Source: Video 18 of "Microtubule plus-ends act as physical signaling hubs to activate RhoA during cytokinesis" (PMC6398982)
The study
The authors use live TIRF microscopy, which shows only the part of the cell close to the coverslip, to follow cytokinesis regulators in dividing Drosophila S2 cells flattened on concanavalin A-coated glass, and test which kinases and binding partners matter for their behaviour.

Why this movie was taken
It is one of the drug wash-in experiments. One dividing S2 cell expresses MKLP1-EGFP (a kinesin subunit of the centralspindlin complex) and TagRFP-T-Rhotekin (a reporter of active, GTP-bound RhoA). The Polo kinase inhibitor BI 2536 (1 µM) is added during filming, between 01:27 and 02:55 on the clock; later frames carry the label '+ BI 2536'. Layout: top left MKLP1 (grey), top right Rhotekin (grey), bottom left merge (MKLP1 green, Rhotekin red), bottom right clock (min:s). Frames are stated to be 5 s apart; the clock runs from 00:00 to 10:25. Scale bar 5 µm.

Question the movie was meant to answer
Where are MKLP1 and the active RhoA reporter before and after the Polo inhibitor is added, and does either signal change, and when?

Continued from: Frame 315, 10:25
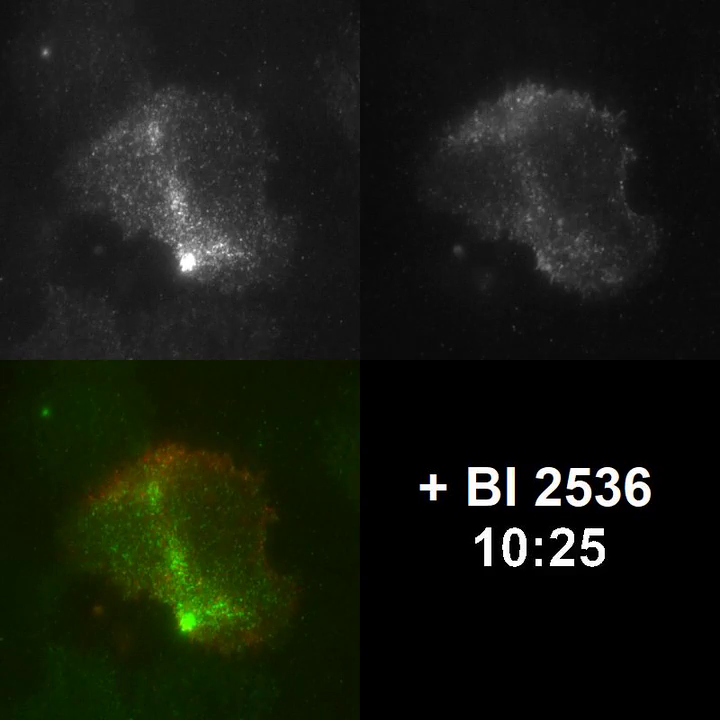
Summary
Dividing cells place their contractile ring by gathering centralspindlin on equatorial microtubules and cortex. There it helps activate Ect2 (Pebble), which loads RhoA with GTP. Before the drug (00:00–01:27), this S2 cell condensed scattered MKLP1 puncta into an equatorial band, and Rhotekin, and so active RhoA, narrowed onto that band. At 02:55, the first frame with BI 2536, both signals were more concentrated there, and both also marked the spiky far edge, which probably forms the other end of the division plane. Equatorial Rhotekin then fell in two steps. Its excess over neighbouring cortex dropped by about 40% within 25 s, while MKLP1 in the same tract fell by about 10%; it held level until about 06:00, then declined to a low plateau by about 08:30. MKLP1 meanwhile stayed: its band consolidated by about 05:00, resolved into a line of foci by 07:55, then partly loosened. No margin visibly ingressed. The likely explanation is that centralspindlin without Polo activity cannot keep Ect2 active, so RhoA hydrolyses its GTP faster than it is reloaded. A review covering this group's S2 work says centralspindlin loading onto microtubule tips needs Aurora B, whereas Ect2 recruitment and RhoA activation there need Polo (PMC6784142). Ect2 and microtubules are unlabelled here, so this step is inferred.

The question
The movie answers this partly. Where the markers are is clear: MKLP1 and Rhotekin share the equatorial tract throughout, Rhotekin as the wider zone. MKLP1 changes shape and ends about a third below its 05:00 peak; Rhotekin along the tract ends about three-quarters below its 02:55 level, with a remnant still about twice the neighbouring cortex. The early step begins by 03:00, but the 88 s gap hides its timing relative to drug arrival, and focus softened at the same time. The slow step cannot be assigned to the drug. Rhotekin also fades over flanks and far edge. In an untreated cell from the same study (Video 8), filmed with red Rhotekin, a neighbouring, apparently non-dividing cell dims by about half over the movie, and the equatorial excess, corrected for that neighbour, still falls by about two-thirds between roughly 4 and 10 min. Bleaching and normal decline are therefore real alternatives.

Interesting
1. At 02:55 RhoA activity peaks more than 2 µm from the largest MKLP1 mass, yet before the drug and late in the movie weak Rhotekin maxima lie beside it. Centralspindlin there may be stored or inactive for a time, or the reporter excluded. I am confident of the shift, less of its meaning. Imaging tagged Ect2 with both markers, in vehicle controls, would test it.

2. MKLP1 gathers into short bands just inside the Rhotekin-rich far edge by 04:25; the one nearest the division line then moves about 1.5 µm inward and lines up with the middle focus by 07:55, while the outer ones disperse after about 07:05. Centralspindlin may be patterned onto one line from both ends. In a BI 2536-treated cell with labelled microtubules (Video 13), MKLP1 clusters at microtubule tips on two facing margins and later forms lines. The movement is clear; the mechanism is a guess. Labelling tubulin or EB1, or acutely depolymerising microtubules, would test it.

3. MKLP1 puncta reappear over flanking cortex by 07:55 and 10:25, while the margin mass shrinks from about 04:30 on. Much of the reappearance is recovered focus at 05:55, but centralspindlin may also be less well confined without Polo activity, or at mitotic exit. Confidence is low. FRAP, single-particle tracking and drug washout, with a membrane marker, would help.

